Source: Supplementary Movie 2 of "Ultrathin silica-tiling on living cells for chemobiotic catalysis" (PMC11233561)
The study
The authors coat individual living baker's yeast cells (Saccharomyces cerevisiae) with positively charged, sheet-like silica "nano-tiles" (2D-SiNTs, about 200 nm wide and 8 nm thick) that attach electrostatically to the cell surface. The tiles can carry metal catalysts or enzymes, to be combined with the yeast's own biocatalysis.

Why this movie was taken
It is a live-cell confocal (CLSM) recording of coated yeast (Yeast@2D-SiNTs), made to follow the cells and their coating during cell division. It is a single-panel field containing many cells. Going by the labelling described for the paper's other confocal images, green is the fluorescein-labelled silica tiles and red is the label on the yeast cell wall or membrane (the paper uses both terms). Scale bar 25 µm. No clock is printed in the frames, and neither the frame interval nor the total duration is given in the text available; the movie file repeats many frames.

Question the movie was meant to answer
Do the coated cells divide, and what happens to the silica coating on the cells over time?

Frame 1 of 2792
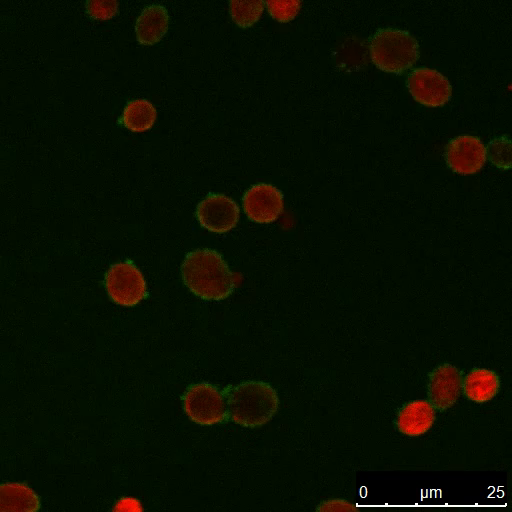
Each budding yeast cell here wears a mosaic of silica nano-tiles over its wall. The wall is a mesh of glucan and chitin beneath mannoproteins, whose phosphate and carboxyl groups make it negative enough to hold the positive tiles. In budding yeast generally, a mother hardly stretches her old wall; polarised secretion along actin cables lays new wall into a bud, which septation later cuts free. Tiles can neither multiply nor be secreted, so if they stay put, daughters should emerge bare while mothers remain coated. The movie tests this, and whether coated cells can divide at all.

At the start, most cells are round to oval, about 5–8 µm across, and carry a thin, uneven rim of fluorescein tiles, with clumps on some surfaces and where neighbours touch, so tiles may be bridging cells. At least one large cell already bears a bud about 2 µm wide, with the cell label but almost no tile signal, as expected of wall made after coating; a neighbouring cell has a similar, fainter body beside it, probably also a bud. The cell label fills many interiors rather than only outlining them, and its strength varies widely, perhaps through differences in dye uptake, permeability or focal depth, so it cannot establish viability; growth must.

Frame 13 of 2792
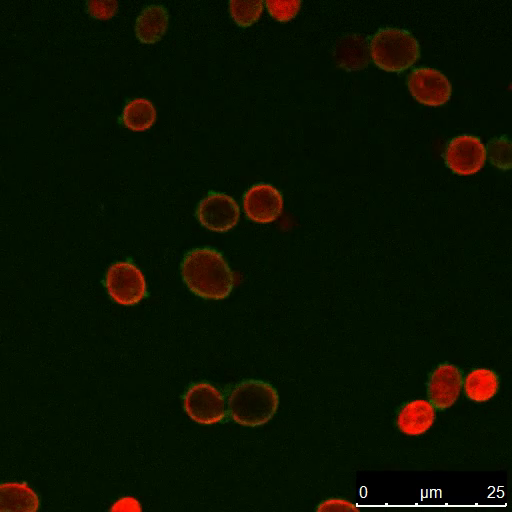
The cells have not visibly grown or divided over this interval. Mothers keep their size and place, and the small body on the large mother and the fainter one beside its neighbour do not enlarge. The focal plane shifts toward the middle of many cells, so the apparent sharpening of their edges is not new wall synthesis or label uptake.

This view does clarify the layering. Many cells now carry the cell label as a ring around a darker interior, as expected for a wall or membrane stain, with tile signal as a ragged fringe just outside it. The tiles therefore appear to sit on the outer surface, with no clear sign of entry. This corrects the earlier note: much of the interior filling came from optical sections through the caps of cells. A few cells still fill strongly, with darker patches inside that could be vacuoles; their envelopes may be more permeable to dye. Tile clumps between the touching pair look weaker, but refocusing could explain that without shedding.

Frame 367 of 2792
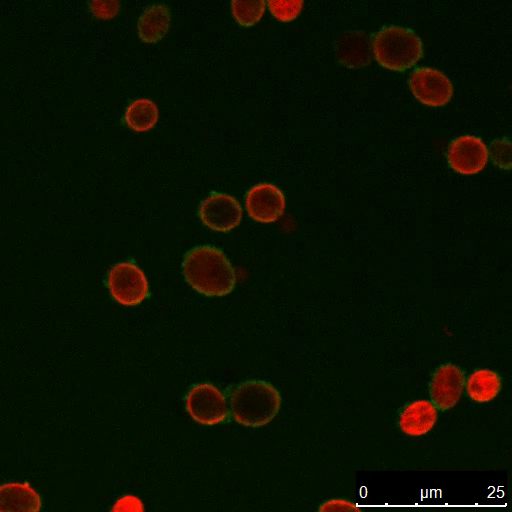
The coated yeast complete no division, but the large mother is slowly extending her bud. The bud is just over 2 µm across, and its tip now lies about 0.5 µm farther from her centre than at the start of the interval, while her opposite side has not moved outward. That is what polarised wall deposition in the bud would produce, although a focus change could account for part of such a small gain. Mother and bud shift together by a fraction of a micrometre relative to their neighbours, which supports a physical connection. The bud still carries cell label without a detectable tile fringe. The fainter body on the neighbouring cell stays in place, with little if any growth.

On the mothers, the larger tile clumps keep their positions, including those at the poles and sides of isolated cells. The tiles therefore seem anchored to the wall rather than sliding over it, probably by many charge contacts per sheet, and there is no clear shedding. In the strongly filled cells, the darker patches change outline, which could reflect vacuoles shifting or slightly different optical sections.

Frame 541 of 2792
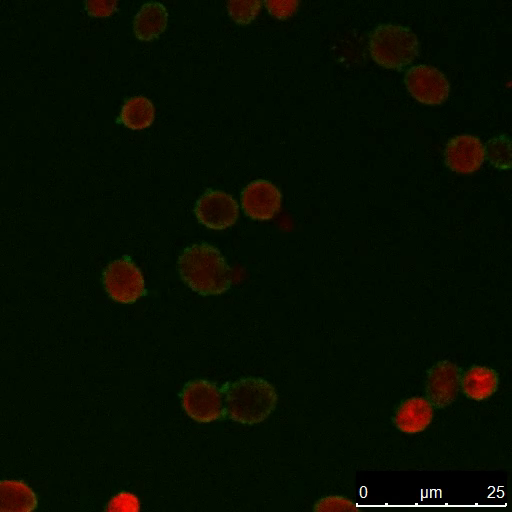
The coated yeast complete no division, but both small buds reach farther from their mothers. The tip of the large mother's bud moves out by about half a micrometre and that of her neighbour's by about a quarter. The refocusing that occurs here contributes to these numbers, so the gain is suggestive rather than secure, but both buds change in the direction that continued wall insertion would give. Both bodies still carry cell label without a detectable tile fringe. The mothers do not enlarge and the cells keep their contacts, so neither bud has separated.

The cell-label rings gradually soften into dimmer, more evenly filled profiles, while tiles remain around the mothers. A shift of the focal plane toward the cell caps explains this better than label moving inward. The faint cell beside the large upper cell now shows scattered tile specks, as expected if the section grazes its coat. The coating therefore looks like a patchy mosaic, probably leaving gaps for exchange with the medium. Clumps persist at the poles of isolated cells and between the touching pair, so the earlier weakening there was probably focus rather than shedding.

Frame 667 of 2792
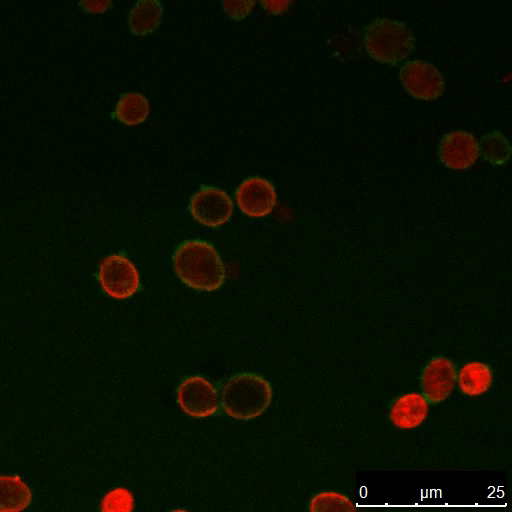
The neighbouring mother's bud swings on her surface while the coated yeast show no further measurable growth. At steady focus, its axis turns by about 13° within a few tens of frames, but it stays against her wall. A flexible neck, or a small roll of the whole pair, would allow this; growth alone would not act so quickly. The cells then stay almost unchanged until an abrupt refocus late in the interval, when several mothers show sharp envelope rings around dark interiors again. This is too sudden and widespread for wall synthesis. The two buds fade as their mothers sharpen, so they probably lie above or below the mothers' midplanes, and their apparent sizes just before and after this refocus should not be compared.

The new section separates two kinds of cell. Most ringed mothers keep the label at their envelope, whereas the bright cells of the lower cluster stay filled in both sections, with dark, vacuole-like patches inside. Their label is therefore probably truly internal, perhaps because their membranes have become leaky, although death is not shown.

Tiles still lie just outside the label ring. The fringe looks heavier on the same side of several mothers, which suggests channel offset rather than a polarised coat. Clumps between the touching pair dim again with focus, so shedding is not established.

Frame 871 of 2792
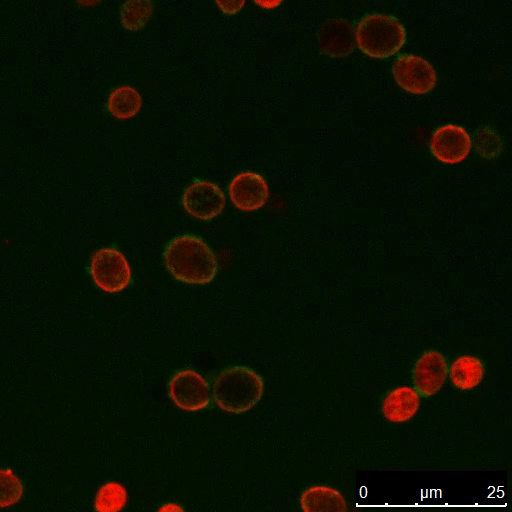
A possible new bud begins to show on a coated cell. Late in the interval, a faint, tile-poor bulge appears on the upper flank of the isolated oval cell, between two tile clumps that stay in place. Earlier sharp views of this flank showed no bulge, which fits a bud pushing out through a gap in the coat, but the section is also moving to a new depth and could be exposing it. No cell divides, and the two known buds stay faint, with no measurable enlargement, while the whole field drifts together.

A third small, tile-poor body becomes much clearer beside the bright ringed cell at the right. It was already faintly traceable at the start of the recording and strengthens along with a refocus that sharpens the envelopes of that cell and the large upper mother, so it is an existing body brought into the section, probably a bud. Its lack of detectable tile signal fits wall made after coating, but such a dim profile could hide a thin coat. The speckled cell beside the upper mother now appears as a dim disk about 6 µm wide, supporting the idea that the section had grazed its coat.

Tile clumps persist on the isolated oval cell, while one on the small round cell fades, probably with focus. In the strongly filled cells, the dark patches keep changing shape, perhaps as vacuoles move; this alone does not show metabolic activity.

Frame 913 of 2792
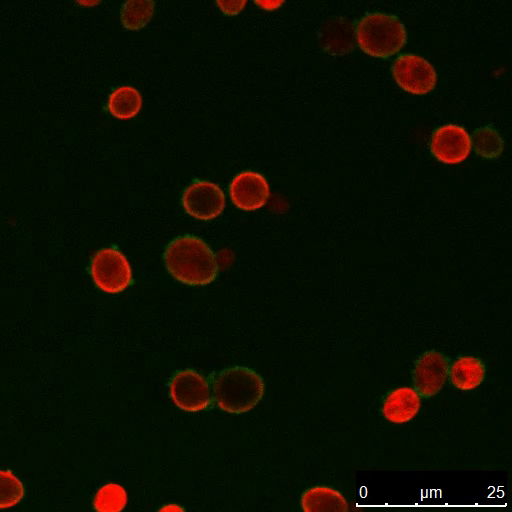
The coated yeast still show no division, but the contrast between old and new wall is clearer. The two known buds return to view, about 3 µm across, with cell label and no detectable tile fringe, while their mothers' tiles stay visible. Two other dim cells, one beside the upper mother and one beside the bright ringed cell at right, do show tile signal, so dimness alone need not hide a coat. This favours buds whose wall formed after coating.

The buds' return is not measurable growth: the third small body fades as they brighten, so it probably lies at a different height. Tile clumps between the touching pair also reappear, which supports retention over shedding.

In the lower cluster, the oval cell brightens briefly, then dims strongly while its ragged tile fringe remains and its neighbours stay filled. This weakens my earlier inference that its label is internal; its signal depends strongly on the section, whereas the neighbours may still be permeable.

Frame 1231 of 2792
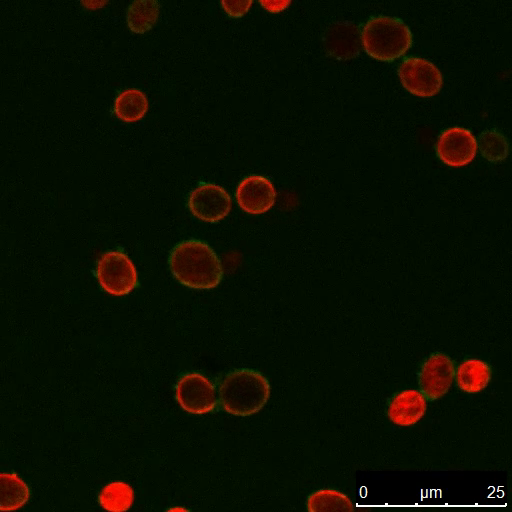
The coated yeast complete no division, but their buds keep growing. The tip of the large mother's bud moves about half a micrometre farther from her centre and that of her neighbour's about 0.3 µm, while the mothers keep their diameters. Growth confined to the bud is what a budded yeast cell normally shows, because bud wall is much more extensible than mother wall [PMC6763471]. Each bud stays beside its mother as the field drifts, and the neighbour's bud continues to swing round her, so neither visibly separates. Both fade when their mothers' envelopes sharpen, as before when focus shifted.

The faint body on the upper flank of the isolated oval cell also stands farther out, by about half a micrometre, and still lacks tile signal, which strengthens the case for a young bud there. Its mother keeps her clumps at the top and sides, and the smaller ringed mother keeps hers at the upper edge. Clumps between the touching pair dim again, without clear evidence of shedding.

In the lower cluster, the tile-fringed oval cell regains mottled interior label while many mothers remain ringed. This partly restores the case for internal label there. Its round neighbour repeatedly shows a rounded dark compartment about 1 µm wide, probably a vacuole excluding the dye. Its changing outline could reflect movement or sectioning, so it does not establish viability.

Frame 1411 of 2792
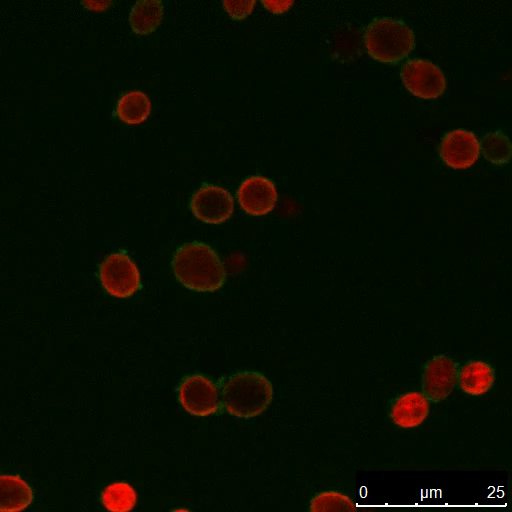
The coated yeast continue budding, but too slowly for this interval alone to prove it. The large mother's bud reaches about 0.2 µm farther from her centre, and her neighbour's bud changes by less, which is close to the effect of refocusing. The small gain does continue a steady outward trend: the large mother's bud now extends about 2 µm farther than it did in the first frame, while the mothers have not enlarged. That points to slow growth rather than arrested buds. With the frame interval unknown, the rate cannot be compared with that of uncoated yeast, so any slowing by coating, nutrients or light cannot be judged.

Tile retention is better supported. The clumps bridging the touching pair are distinct again, and the isolated oval cell keeps hers at the top and lower side, so the earlier dimming was not lasting loss.

In the lower cluster, the oval cell dims and recovers with focus, then dims again, without losing its fringe. Its round neighbour's dark compartment changes outline even between similarly focused views, which makes internal movement somewhat more plausible, though passive drift or small height changes remain possible.

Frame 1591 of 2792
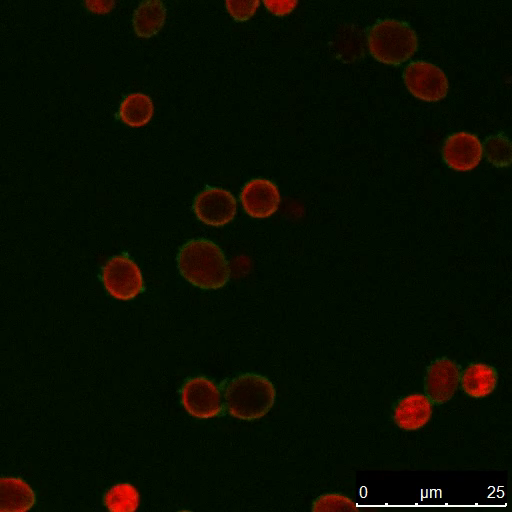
The budding pair moves as a hinged unit, but it does not divide. Late in this interval the large mother shifts in a few quick steps by about 1 µm relative to her neighbours. Her bud hardly moves sideways with her, so the axis joining them swings by roughly 10°. They stay next to each other, as expected if a neck or septum still joins them, although simple adhesion could also hold them. Growth would not act this suddenly; a weakly attached mother was probably nudged by flow or settling.

The bud remains tile-poor and is now about 4 µm across, roughly twice its first apparent width, although the gain within this interval is only about a tenth of a micrometre. Her neighbour's bud reaches about 0.2 µm farther out. The mother keeps her tile fringe through the shift, so her coat withstands at least this small displacement. The dim, tile-poor body on the isolated oval cell's upper flank remains, though its outline changes little here.

In the lower cluster, the round cell's dark compartments keep changing outline without a consistent direction, and the oval cell retains its coat.

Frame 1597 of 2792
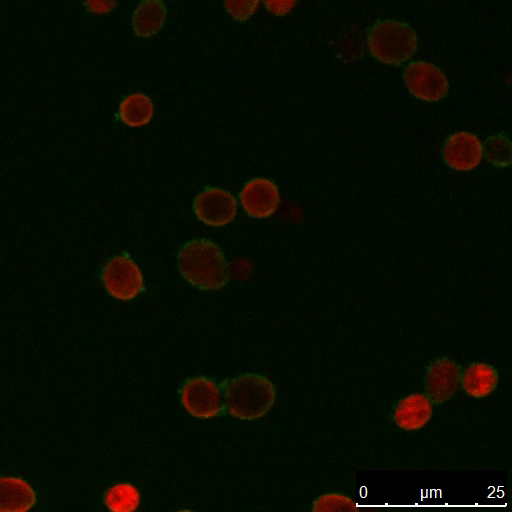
The coated yeast neither grow nor divide over this very short interval. The large mother stays where her sudden shift left her, with her bud still beside her and her tile fringe intact, so that displacement was not a momentary jolt. Her bud and the one on the neighbouring mother each seem to shift by a few tenths of a micrometre while their mothers hold still. Tethered buds could rock this way, but profiles this dim are hard to place, and neither bud enlarges. Slightly softer envelopes on several mothers again fit a small focus change.

In the lower cluster, the round cell's dark compartments break into a streakier pattern within a few frames, while the cell's outline stays nearly fixed. Wall or vacuole growth would not rearrange the interior this fast. Vacuoles or other contents jostling passively is plausible, but scan noise and height changes could contribute, so this is still not evidence of viability.

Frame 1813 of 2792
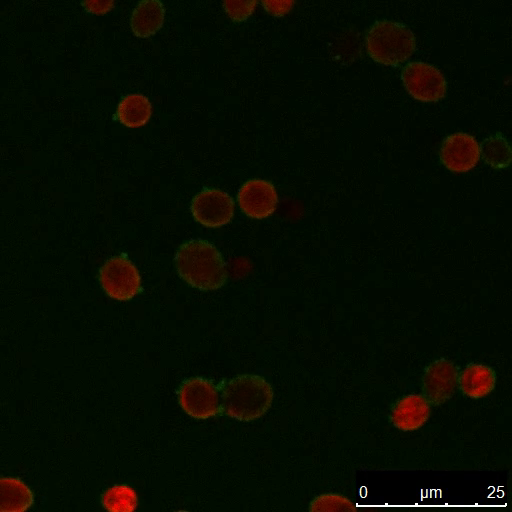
The budding pairs remain joined, and the large mother's bud keeps growing. Its tip moves about 0.4 µm farther from her centre over this interval, at her new, shifted position, and it is now about 4 µm across without a detectable tile fringe. She keeps both her diameter and her own fringe, so new surface is being added in the bud and not between her tiles. The neighbouring bud changes by only about a tenth of a micrometre and stays in place, so the small shifts noted before look like reversible rocking or measurement error rather than early separation.

In the lower cluster, the far round cell again shows a distinct dark compartment about 1 µm wide, which then gives way to patchier, curved dark areas. Its return means the earlier streaky pattern was not lasting fragmentation. A vacuole moving through the optical section fits, but so does the focus change that sharpens and then softens the mothers' envelopes, so activity remains unproven.

Tile clumps persist on the isolated oval cell and between the touching pair. The final dimming spans nearly all cells, so it does not indicate selective coat loss.

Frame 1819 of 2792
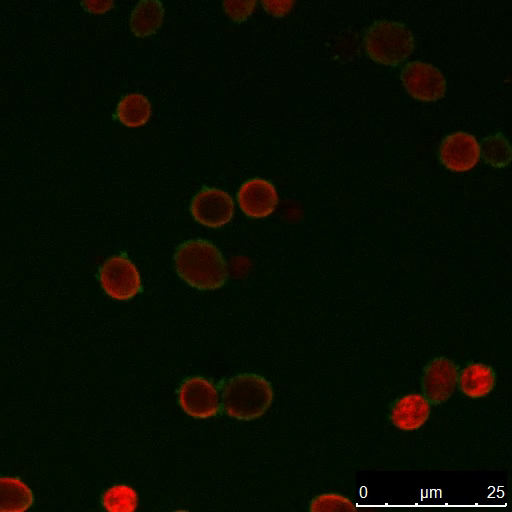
The coated yeast neither grow nor divide in this brief interval; their envelopes return to view. Several central and lower mothers regain crisp label rings, and the large mother's tile fringe becomes more continuous, so the previous dimming was reversible, not bleaching or coat loss. The large upper mother and speckled neighbour stay dim, and the small tile-coated cell at far right loses brightness in its tile clump. These opposite changes suggest a focus shift across cells at different heights, not a shared change in the coat. Both known buds stay beside their mothers at unchanged size.

In the lower cluster, the oval cell's interior brightens as its outline sharpens, and its fringe persists. The far round cell again shows a compact dark compartment near one side, while the other breaks into several small dark patches. These could be dye-excluding vacuoles crossing the section, but the accompanying refocus means they cannot demonstrate active movement.

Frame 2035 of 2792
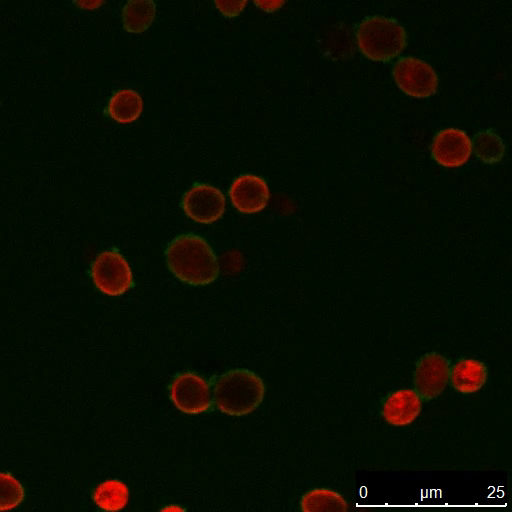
The coated yeast drift together by about 1.5 µm and complete no division, but budding continues. The known buds each gain only 0.1–0.2 µm in reach, still without a detectable tile fringe. The younger body on the isolated oval cell changes more: late in the interval it stands clearly out from the flank, about half a micrometre or more farther than before, although the section also changes depth there. The lower cell of the upper pair shows a slight, tile-poor point at its free end late in the interval, possibly the start of another bud. The drift is shared by the whole field, so it does not test the bud necks.

Late in the interval, many mothers briefly show sharper label rings while the tile clumps between the touching pair almost vanish, then the clumps partly return. Clumps there have repeatedly dimmed as envelopes sharpened, so they probably sit above or below the cells' midplanes. The weaker tile fringe on some mothers now is likewise not evidence of shedding.

During that same refocus, the oval cell in the lower cluster fills more brightly and shows a curved dark band inside, resembling its neighbours. This adds support for label inside that cell, with a vacuole or other compartment probably excluding it. The band fades as the section reverts, so it does not show active movement.

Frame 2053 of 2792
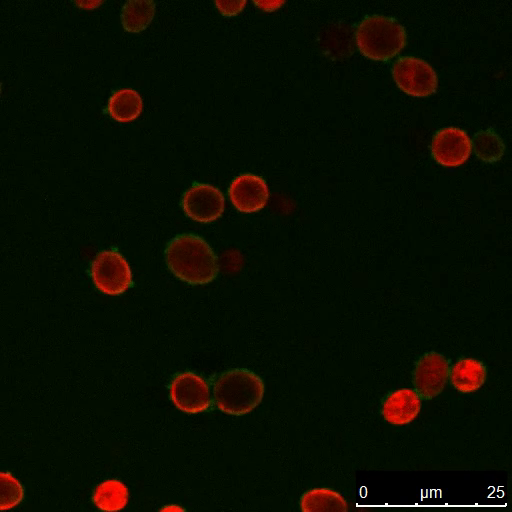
The coated yeast do not divide or measurably grow in this brief interval. Both known buds stay beside their mothers at about 4 µm, without a detectable tile fringe, and the large mother keeps her coat.

The touching pair and lower cluster abruptly gain cell label, then lose part of the gain. The change begins partway down the larger touching cell, along a straight scan line that also cuts across the far round cell, while cells above it at first barely change. No wall synthesis or dye uptake would stop at such a line; a focus jump or a signal step during the scan would. The tiles between the pair persist throughout, again favouring retention over shedding.

This corrects my reading of the far round cell: some of its rapid, streaky interior changes probably came from scanning rather than jostling vacuoles. Compartments that persist between scans may still be vacuoles, but their flicker says nothing about viability.

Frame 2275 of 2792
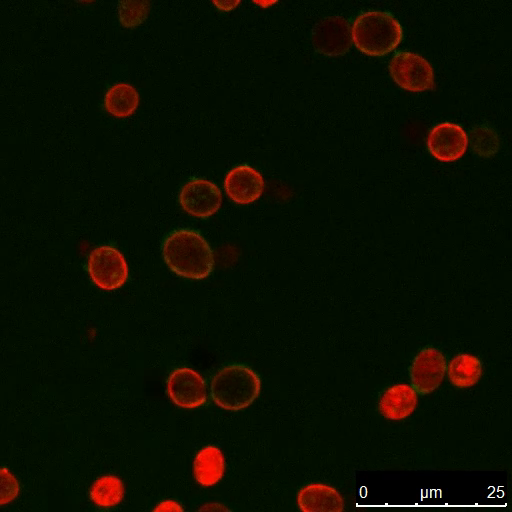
At least two more coated cells now appear to be budding, although none completes a division. The body on the isolated oval cell's upper flank becomes distinct, over 2 µm wide and tile-poor, and much larger than in the similarly deep section at frame 871, so it has grown rather than merely come into focus. The lower cell of the upper pair now carries a pointed, tile-poor tip that reaches nearly 1 µm beyond her earlier outline. The sections at frames 871 and 1231, which also showed her envelope sharply, had no tip there, so a newly emerging bud is likely. The third tile-poor body, beside the bright ringed cell at the right, is also larger than at frame 871.

The bud on the large mother's neighbour reaches about 0.4 µm farther out and stays with its mother as she shifts about 0.6 µm relative to nearby cells, which modestly supports a persisting neck or septum. A strongly filled cell with no clear tile fringe settles from out of focus among the lower cells. It is a full-sized arrival, not a daughter, and its coat is thin, lost or hidden by the section.

Tile clumps between the touching pair dim again as their envelopes sharpen, so this is not evidence of shedding. Faint tile-channel mottling inside the small ringed mother could be autofluorescence or out-of-focus coat; uptake is unproven.

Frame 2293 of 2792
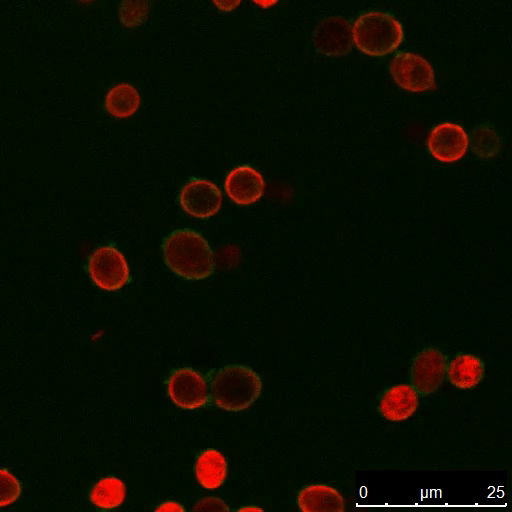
The coated yeast neither divide nor measurably grow over this short interval. Partway through, the touching pair and lower cluster blur, while the cells above them and those near the bottom stay much sharper, before all regain their outlines. That pattern fits a focus disturbance during the scan, not lysis or dye loss.

At the slightly different focus that follows, the large mother's bud brightens as her envelope softens, still without a detectable tile fringe, and the body on the isolated oval cell fades. The pointed tip on the upper pair's lower cell persists unchanged, as a small bud would over so few frames.

Tile clumps reappear between the touching pair and on the isolated oval cell's lower side, again favouring retention. The mottling inside the small ringed mother largely disappears, as out-of-focus coat would, weakening the case for uptake. The recently arrived filled cell now shows a faint tile edge on one side, so it carries at least a partial coat; it shifts about 0.5 µm relative to its neighbours and is probably only loosely attached.

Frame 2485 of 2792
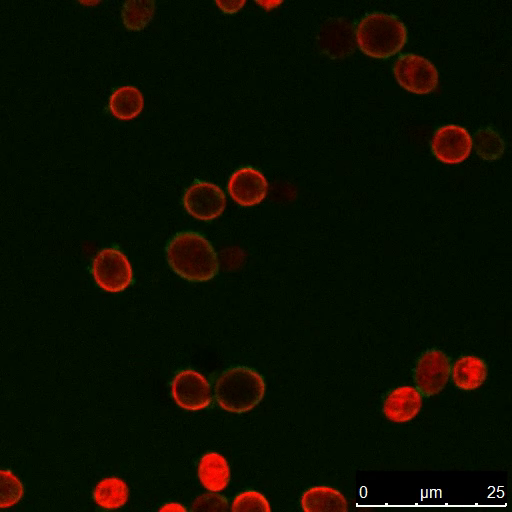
The coated yeast complete no division, but the buds continue to enlarge. Over a shared drift of about 0.7 µm, the large mother's bud gains about a third of a micrometre in reach and is now more than 4 µm across, with no detectable tile fringe, while she keeps her coat and diameter. Her neighbour's bud gains slightly, and the younger bud on the isolated oval cell also reaches about a third of a micrometre farther. The tip on the upper pair's lower cell dims early on as the focus changes, then is seen again as a small, rounded, tile-poor body about 1 µm wide, more like a young bud than a sharp corner of the mother.

Early in the interval, a strongly labelled cell at the field's lower edge shifts about 3 µm toward the recently arrived filled cell, then stays put. It is already full-sized and moves faster than growth would allow, so it is probably a loosely settled cell carried by flow, not a daughter.

Tiles still fringe the touching mothers, and the clumps between them dim as their envelopes sharpen, matching the reversible focus effect rather than shedding.

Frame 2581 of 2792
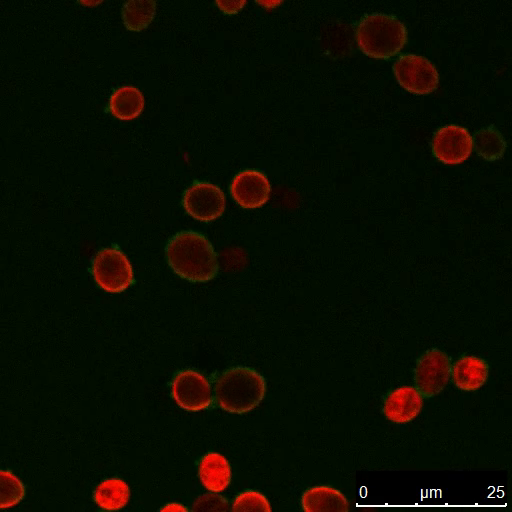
The coated yeast complete no division, and any growth in this interval is too small to measure, but the bud on the large mother's neighbour passes another test of attachment. Early in the interval its mother jumps about 0.6 µm away from the cell next to her, back toward the position she held before her earlier shift. The bud goes with her, perhaps swinging slightly, and the pair then stays put. A second such joint move makes a persisting neck or septum more likely, although strong adhesion could do the same. The large mother's bud remains more than 4 µm wide beside her, and neither bud shows a detectable tile fringe.

The clumps between the touching pair return as the larger cell's envelope softens, and remain visible when it partly sharpens again. This again supports retention, and means the clumps do not always dim as envelopes sharpen. The body on the isolated oval cell fades, probably with focus. A small labelled speck that appears above the central mothers changes position freely, so it is probably debris or dye aggregate, not a new bud.

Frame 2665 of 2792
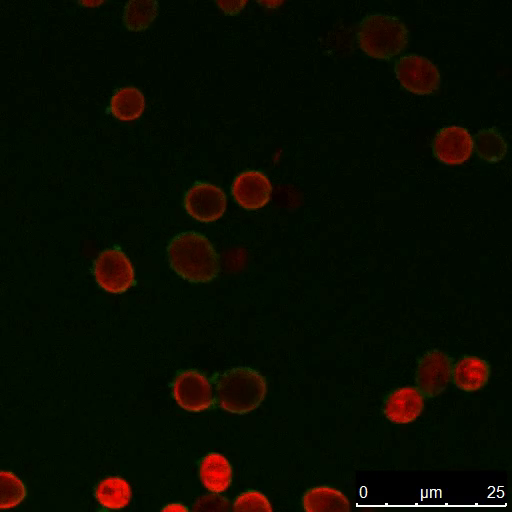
The coated yeast neither divide nor measurably grow over this short interval. Both known buds keep their size and place beside their mothers without a detectable tile fringe, and the coated cells hold their contacts. The free speck meanwhile wanders about 15 µm past the central mothers without sticking, so it is clearly not a bud. A second speck, some 30 µm away, is visible in some of the same frames and does not follow the first one's path. Independent Brownian wandering therefore explains the motion at least as well as a flow through the medium.

Cell label stays fairly steady until late, when it weakens abruptly in most cells and several rings soften. That is too sudden for dye loss or gradual bleaching, and focus is likelier. The oval cell in the lower cluster dims far more than its filled neighbours yet keeps its ragged fringe, as before. Tiles also persist between the touching pair and on the isolated oval cell, so retention still holds. Dark patches in the filled neighbours shift without trend.

